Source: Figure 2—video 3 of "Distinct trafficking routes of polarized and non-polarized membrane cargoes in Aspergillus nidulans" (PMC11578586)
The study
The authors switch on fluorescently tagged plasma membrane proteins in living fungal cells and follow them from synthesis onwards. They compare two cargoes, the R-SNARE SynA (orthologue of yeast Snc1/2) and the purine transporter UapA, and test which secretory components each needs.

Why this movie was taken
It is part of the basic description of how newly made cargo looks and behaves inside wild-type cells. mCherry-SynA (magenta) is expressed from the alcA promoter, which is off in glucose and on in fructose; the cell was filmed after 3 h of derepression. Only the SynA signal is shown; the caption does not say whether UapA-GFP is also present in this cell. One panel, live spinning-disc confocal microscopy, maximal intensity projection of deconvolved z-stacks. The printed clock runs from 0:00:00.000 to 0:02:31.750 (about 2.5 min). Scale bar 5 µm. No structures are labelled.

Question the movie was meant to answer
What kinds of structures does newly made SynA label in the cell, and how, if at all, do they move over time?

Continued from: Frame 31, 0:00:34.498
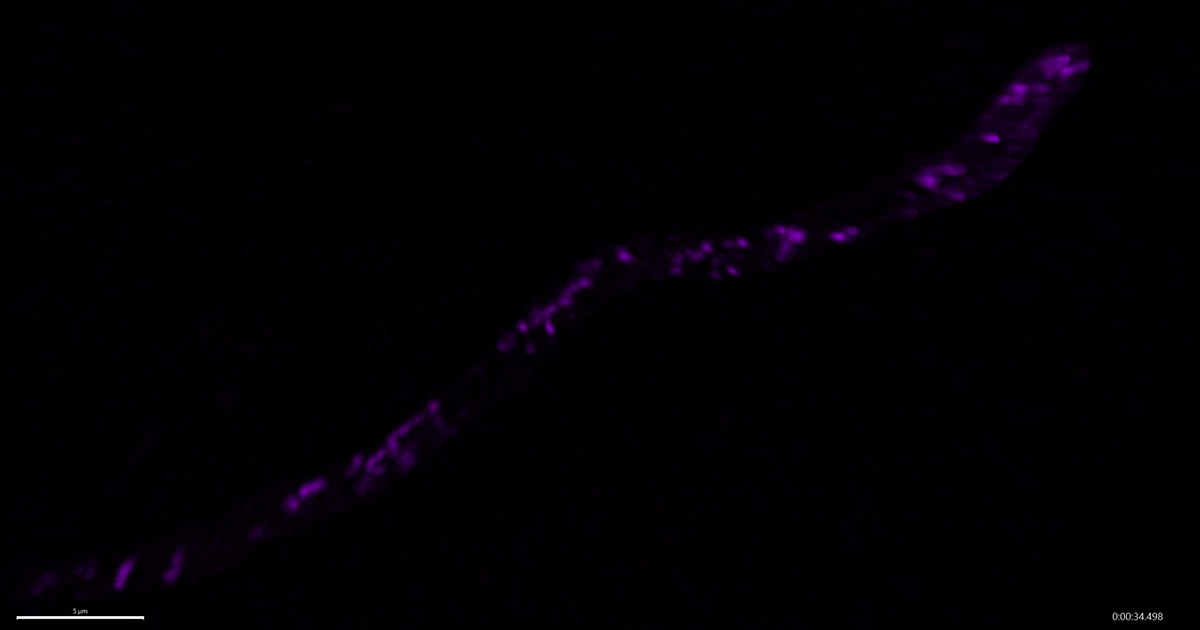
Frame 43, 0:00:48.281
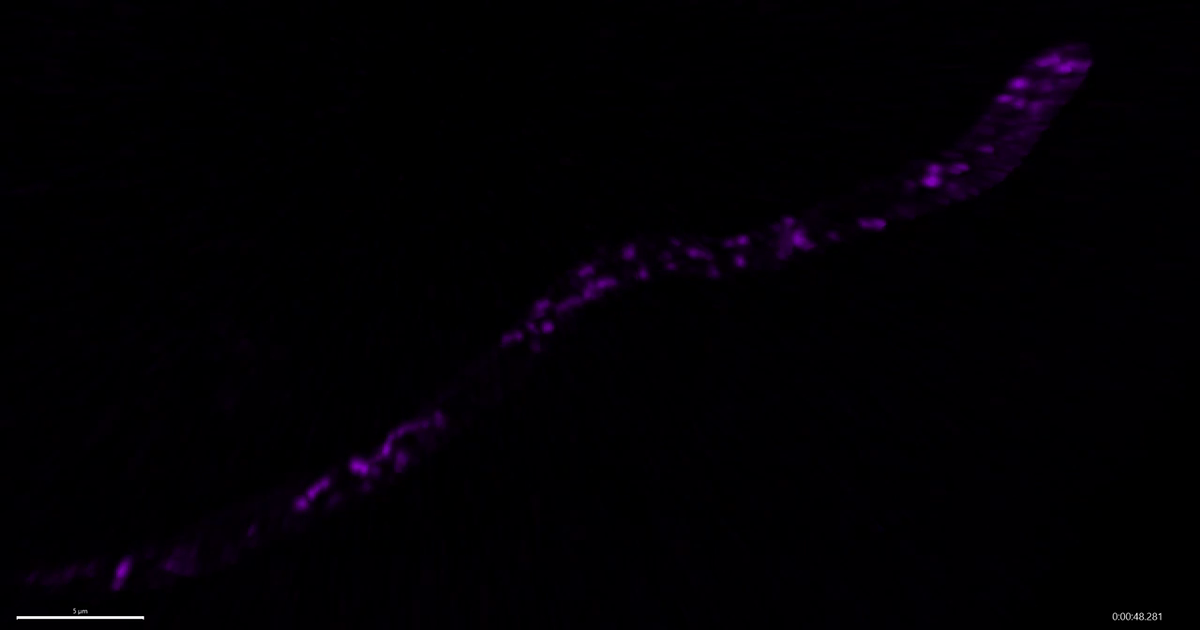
SynA-labelled membranes switch back and forth between rods and puncta within about 14 s, which fits flexible Golgi-like compartments better than one-way breakdown into vesicles. Behind the curved band, a rod separates into two puncta by 0:00:41 and is rod-like again by 0:00:48. The band itself goes from beaded to a nearly continuous thread, whereas the beaded rod behind the bend first becomes more continuous and then splits into puncta and short rods. Whether these membranes really join and separate is unresolved in projection. Near the rear, the rod that had condensed turns diffuse, while its neighbour persists.

Tipward of the compact cluster, a doublet appears to separate: one element advances about 1 µm toward the tip in the first 7 s, then nearly stops, leaving a dimmer punctum behind. This could be brief motor-driven movement followed by tethering. At the apex, SynA gathers transiently into a bright bar, then appears as separate puncta again, so no stable cap has formed.

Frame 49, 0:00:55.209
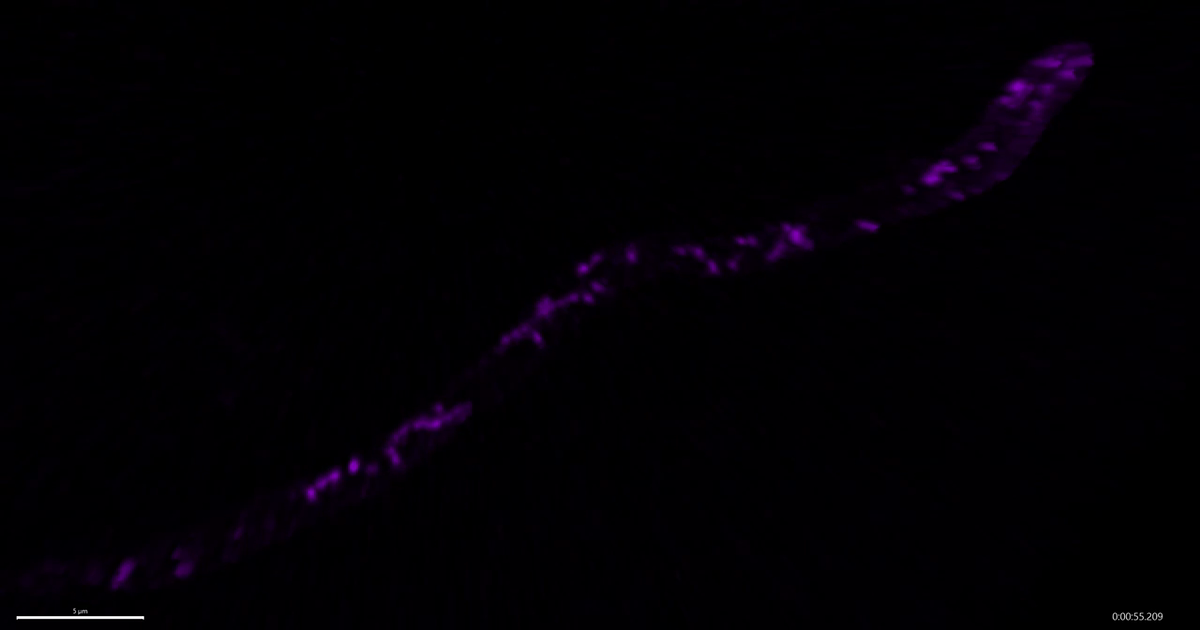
SynA-labelled membranes go on reshaping in place, and the curved band now lengthens. Its tipward end reaches about 1 µm further toward the apex, an average of roughly 0.15 µm/s, while its rear end hooks and parts from the bright punctum behind it. A motor drawing out a Golgi tubule would explain this, but a separate membrane sliding into line would look the same, and the abrupt end may come partly from image processing. The beaded rod behind also sits about 0.5 µm closer to the tip, so neighbouring compartments may be pulled or drift together locally.

Elsewhere, three or four puncta behind the bend become a bent, branched element, the compact cluster opens into a cross, and the diffuse patch near the rear resolves into two puncta beside a rod that stays put. The element that had advanced from the doublet remains almost stationary, which fits tethering. At the apex, SynA is still in discrete puncta without a stable cap.

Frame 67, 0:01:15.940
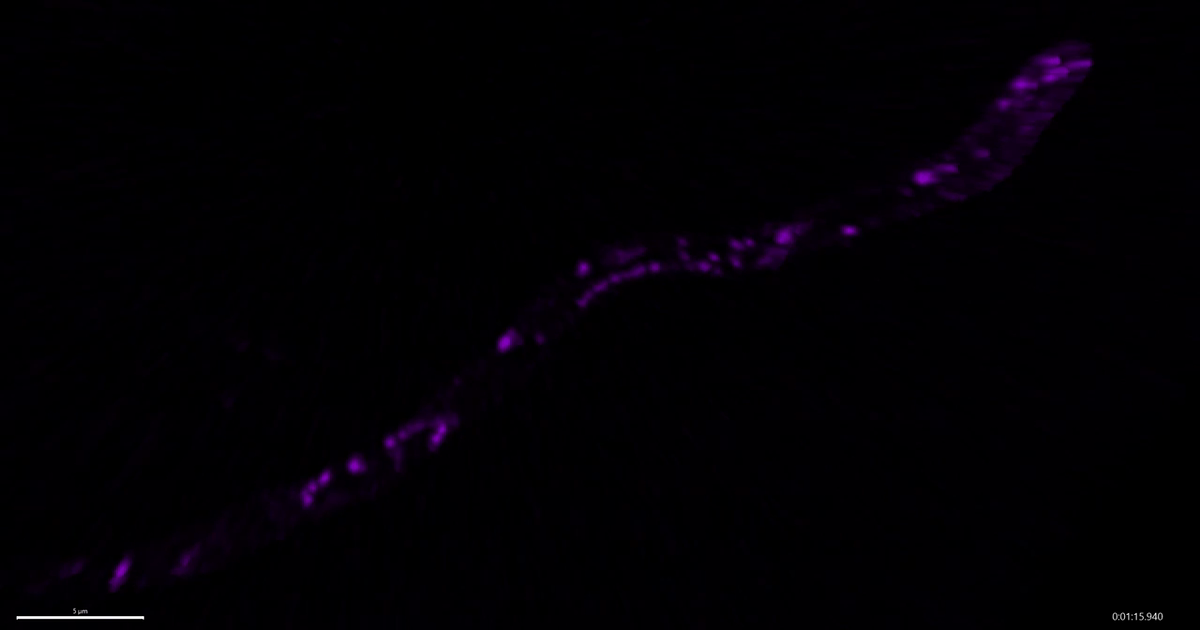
SynA-labelled membranes behind the bend are drawn into a long, thin thread while shifting toward the tip, suggesting that cytoskeletal forces both stretch and move them. The bent, branched element becomes a beaded line, and by 0:01:15 a thread about 3.5 µm long follows the bend, its leading end some 2 µm nearer the apex. Most of that advance comes in the last 7 s, when the puncta behind it reduce to one bright spot and a dim neighbour. A motor-extended Golgi tubule would fit, as would small membranes lined up along a track.

The curved band extends slightly further by 0:01:02, then its leading end pulls back about 1 µm, loops and folds, so its lengthening was reversible. The element that had advanced from the doublet stays put until 0:01:09, then moves about 1 µm rearward, so any tether was temporary.

At the apex, bright SynA lies within about 0.3–0.4 µm of the tip edge at every time point. Signal in the last 0.5 µm peaks at 0:01:02, at about twice its level in the first half minute, then declines. Carriers probably gather briefly at the delivery site, but SynA builds no stable cap.

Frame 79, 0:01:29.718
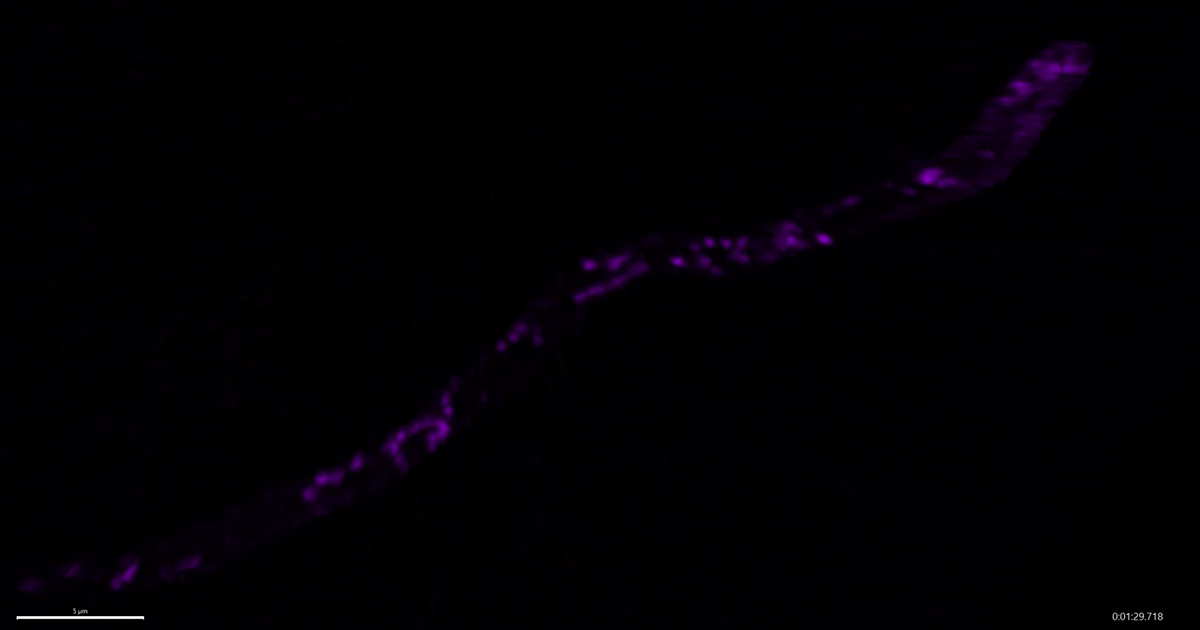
SynA-labelled membranes behind the bend keep stretching, breaking up and reversing, which points to intermittent pulling rather than steady transport to the tip. The long thread stops advancing: its rear end stays put, and by 0:01:29 it is a rod about 3 µm long with a gap separating it from the puncta ahead. The bright spot left behind it dims and spreads by 0:01:22, then resolves into a row of small puncta, perhaps a cisterna drawn out or fragmenting.

The curved band stays folded into an arch. An isolated element appears about 2 µm tipward of it, then is replaced by a thin beaded strand that seems to join the arch's front corner. A tubule growing out or a carrier docking would both fit; overlap remains possible. Behind it, a beaded rod spreads into a row of puncta and regroups.

The former doublet element drifts another 1 µm rearward, slowing as it nears the compact cluster. It now lies behind the place where the doublet separated, so its outward excursion is fully undone. Bright SynA also withdraws from the tip edge, from about 0.3 to 0.6 µm behind it, as if the carriers gathered there have fused, dispersed or moved back.

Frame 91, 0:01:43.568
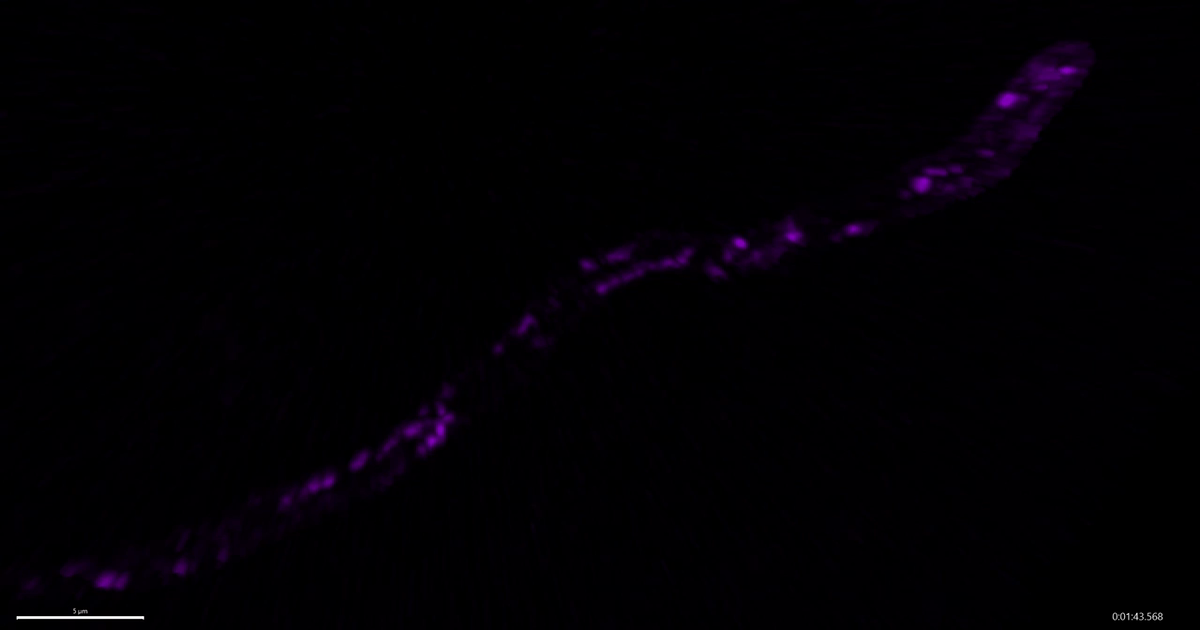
SynA-labelled membranes resume movement toward the tip in two places, so the earlier halt of the long thread was only a pause. In the first 7 s, the thread behind the bend barely moves. By 0:01:43 its rear end has advanced about 1 µm in total and its front nearly 2 µm, making it about 4 µm long and reaching a punctum that had stayed in place ahead. A tubule may have grown into that compartment, or the two may only overlap.

The former doublet element reverses again, going tipward about 0.3 µm, then 0.9 µm. Such slow, bidirectional movement suggests opposing motors or changing tethers.

The arch comes apart at its crown: by 0:01:36 its rear limb has straightened into a chain along one side of the cell, while its front corner forms a bent rod continuous with the tipward strand. By 0:01:43 that rod has resolved into puncta. The membrane may have divided, or two overlapping membranes may have separated.

Near the tip, two puncta give way to one much brighter punctum about 3.6 µm behind the apex, probably membranes gathering rather than new synthesis within seconds. Bright SynA lies farther from the tip edge than before, now about 0.9 µm behind it.

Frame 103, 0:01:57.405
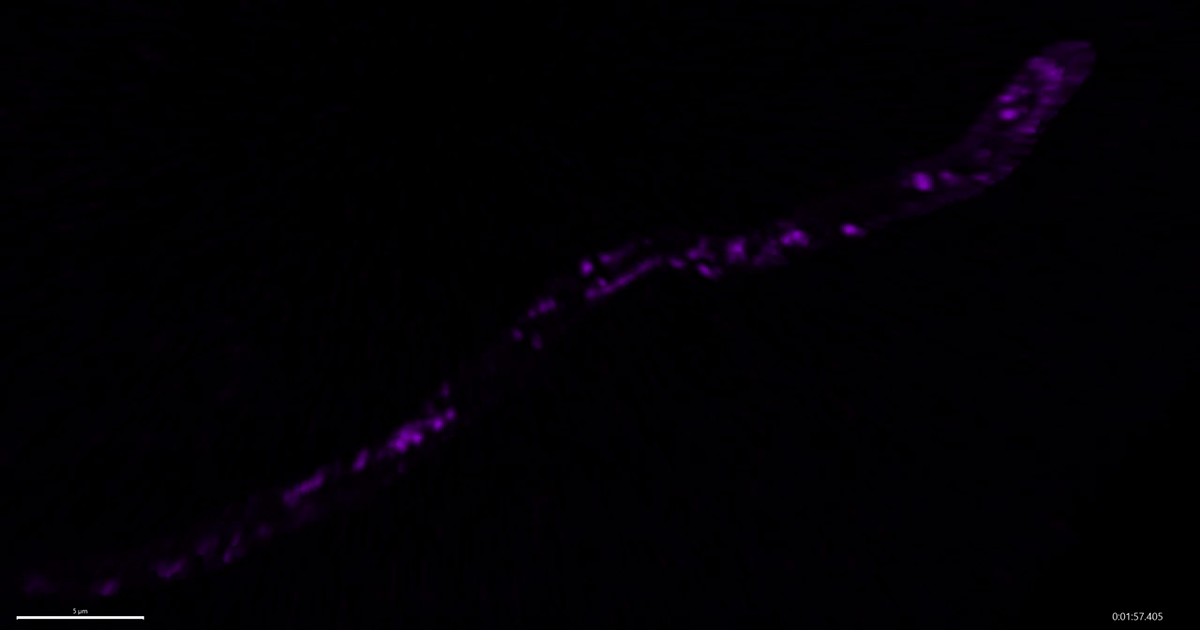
SynA-labelled membranes behind the bend let go of their forward contact, so the long thread's advance and its apparent junction with the punctum ahead were temporary. The thread barely changes in the first 7 s; by 0:01:57 its continuous part is about 3 µm long, its front lies roughly 1 µm further back and a gap leads to separate puncta. A tubule may have retracted or beaded at its end, or membranes that only overlapped slid apart.

Just behind the thread, small SynA elements drift about 0.9 µm tipward over the same 14 s while a neighbour stays put, so local forces or tethers, rather than bulk cytoplasmic flow, probably move them. Puncta left by the arch gather into a single row along one side. Behind them, a chain appears briefly across the hypha, and two or three puncta then give way to a rod about 1.5 µm long.

The former doublet element stays almost still. The brightened punctum near the tip is replaced by two, the brighter still about as intense as the single one but smaller, which fits gathered membranes parting again. Bright SynA continues to withdraw from the apex, to about 1.4 µm behind the tip edge, leaving only faint signal at the apex itself.

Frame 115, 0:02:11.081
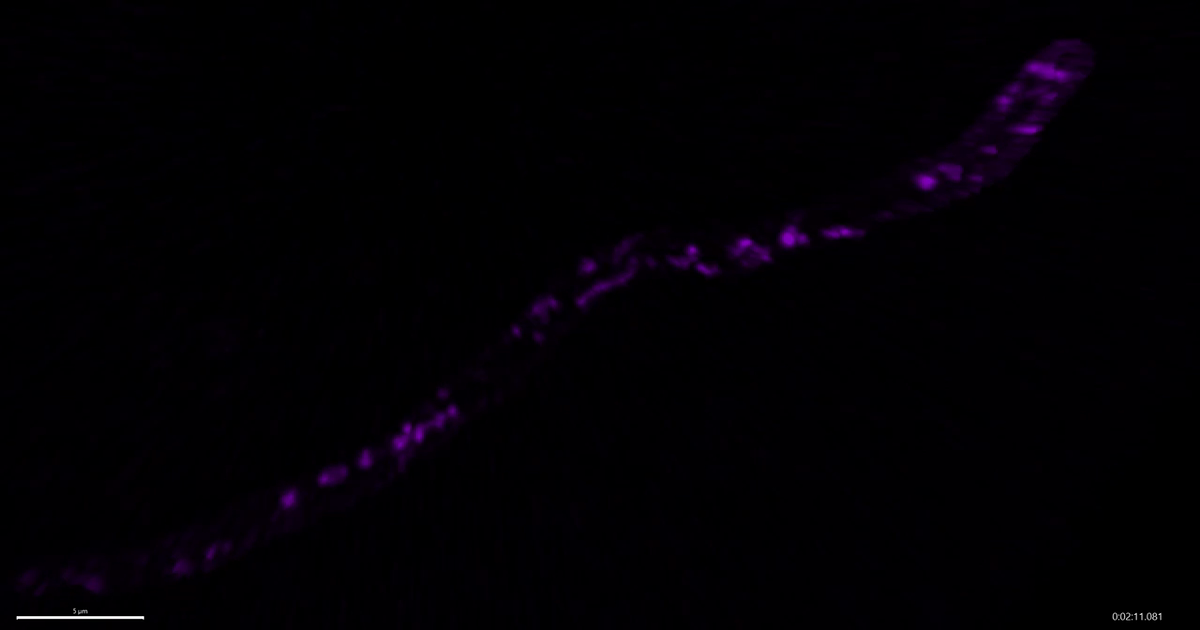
SynA-labelled membranes behind the bend continue to retreat, so the long thread has given up much of its forward gain. In the first 7 s its rear end moves roughly 0.4 µm away from the apex and its front slightly further; by 0:02:11 it is a curved thread nearly 3 µm long that has almost stopped. The former doublet element also moves rearward about 0.6 µm, then appears as a beaded rod about 1.6 µm long. Opposing motors, or pulling against a tether, would explain both.

An elongated punctum appears at 0:02:04 in the sparsely labelled stretch behind the tip and is gone 7 s later. It may be a fast carrier or endosome caught once, though it could also have left by slower movement or lost signal.

The new rod toward the rear divides into two puncta that end about 2 µm apart. Near the tip, SynA again gathers into a transverse bar about 1.6 µm behind the apex, perhaps aligned carriers or cisternae, but no cap forms.

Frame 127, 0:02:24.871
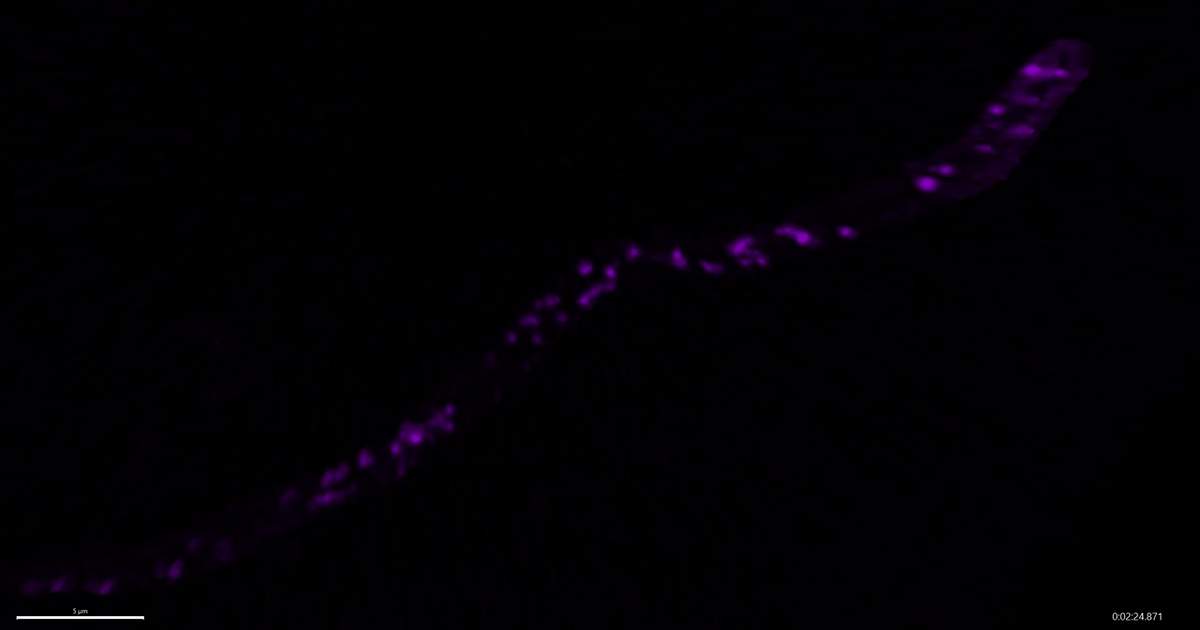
SynA-labelled membranes behind the bend finally break up from thread to puncta, the same reversible elongation and beading seen earlier. The long thread is already beaded by 0:02:17, with its rear end holding still; by 0:02:24 only a short rod of about 1.5 µm remains, with separate puncta ahead. A stretched Golgi tubule may have retracted or divided, or aligned membranes may have drifted apart.

The former doublet element shortens into a compact body about 1.1 µm long while shifting about 0.8 µm tipward, then returns about 0.5 µm rearward as a smaller punctum. Over that second step the compact cluster behind it goes from dim puncta to a brighter rod about 1.6 µm long. Membrane could have passed between them, but local rearrangement is equally possible.

Toward the rear, a bright punctum fades as a slanted rod appears roughly 1.5 µm tipward, perhaps the same membrane moving at about 0.2 µm/s. The transverse bar near the apex loosens, then regains brightness mainly on one side. The bright punctum behind the tip stays put, and SynA still forms no cap.

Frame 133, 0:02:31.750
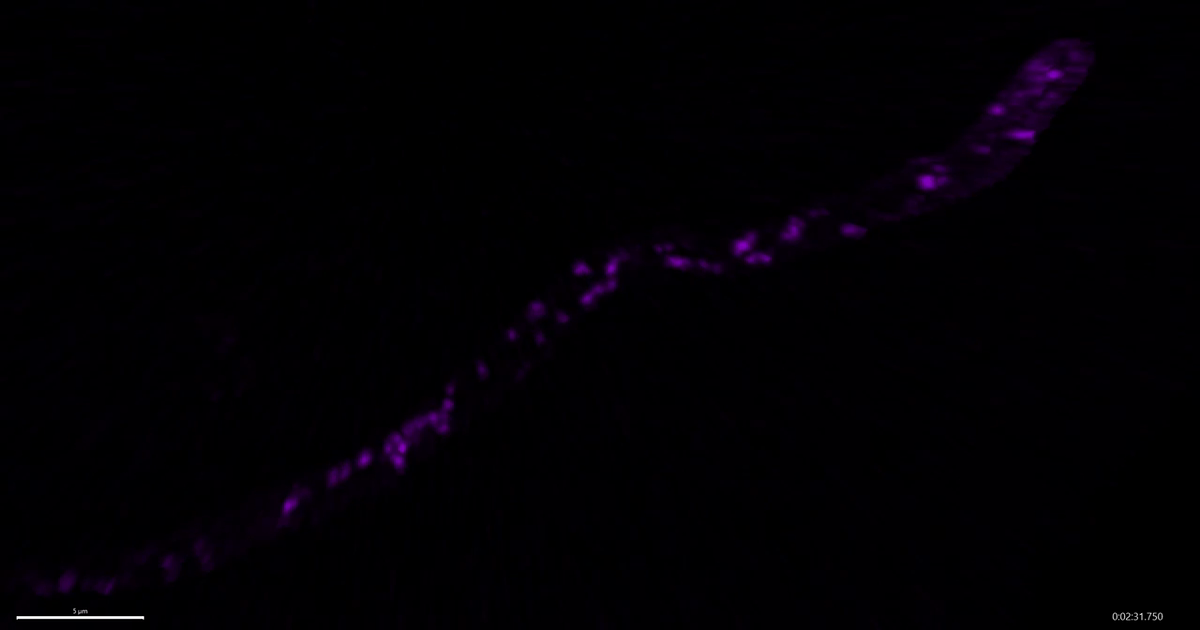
SynA-labelled membranes keep switching form to the end, and one apparent displacement reverses. Toward the rear, the slanted rod disappears while a bright element reappears about 1.5 µm further from the tip, near where the earlier punctum had faded. The same membrane may have shuttled out and back at about 0.2 µm/s, or two membranes may have alternated in focus or brightness. Its neighbours hardly move, which argues against bulk flow. Ahead of them, a bright cluster resolves into a small knot of puncta and a curved strand whose beaded front reaches about 0.5 µm further tipward. A separate punctum occupied nearly the same place until 0:02:17, so it may simply have reappeared in line with the strand, although a tubule being drawn out is possible. The short rod behind the bend persists.

The apical bar disperses into weaker puncta, while the bright punctum behind the tip stays put. Over 2.5 min, visible SynA thus remains mainly in scattered, deformable, slowly and bidirectionally moving membranes, probably Golgi cisternae with some endosomes, and forms no stable cap. Bright SynA did reach the tip edge for about 40 s before withdrawing. Without markers, these membranes' identity remains unproven here, and fast carriers could have been missed.

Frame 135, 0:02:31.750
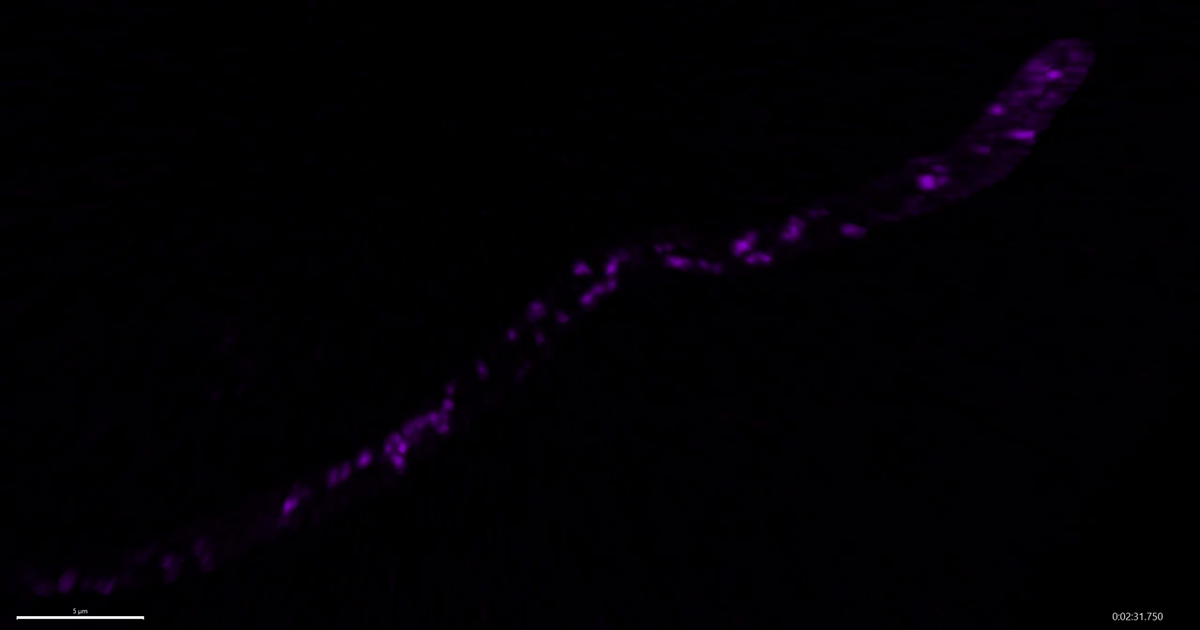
The hypha has had no time to change, because the clock still reads 0:02:31.750 and this is the last time point held on screen. The unchanged SynA-labelled puncta, knot and curved strand therefore say nothing about whether their remodelling has stopped.

The held view does show one difference along the cell. Diffuse SynA signal is most evident in roughly the last 10 µm behind the apex, where the cell is broader and its edge is faintly visible, whereas farther back SynA appears almost only as discrete membranes. The tip haze could be small secretory vesicles too crowded or fast to resolve, some ER, or SynA that has begun to reach the plasma membrane. The absence of a stable cap therefore does not show that no SynA is being delivered. A surface marker and faster imaging would be needed to tell these apart.

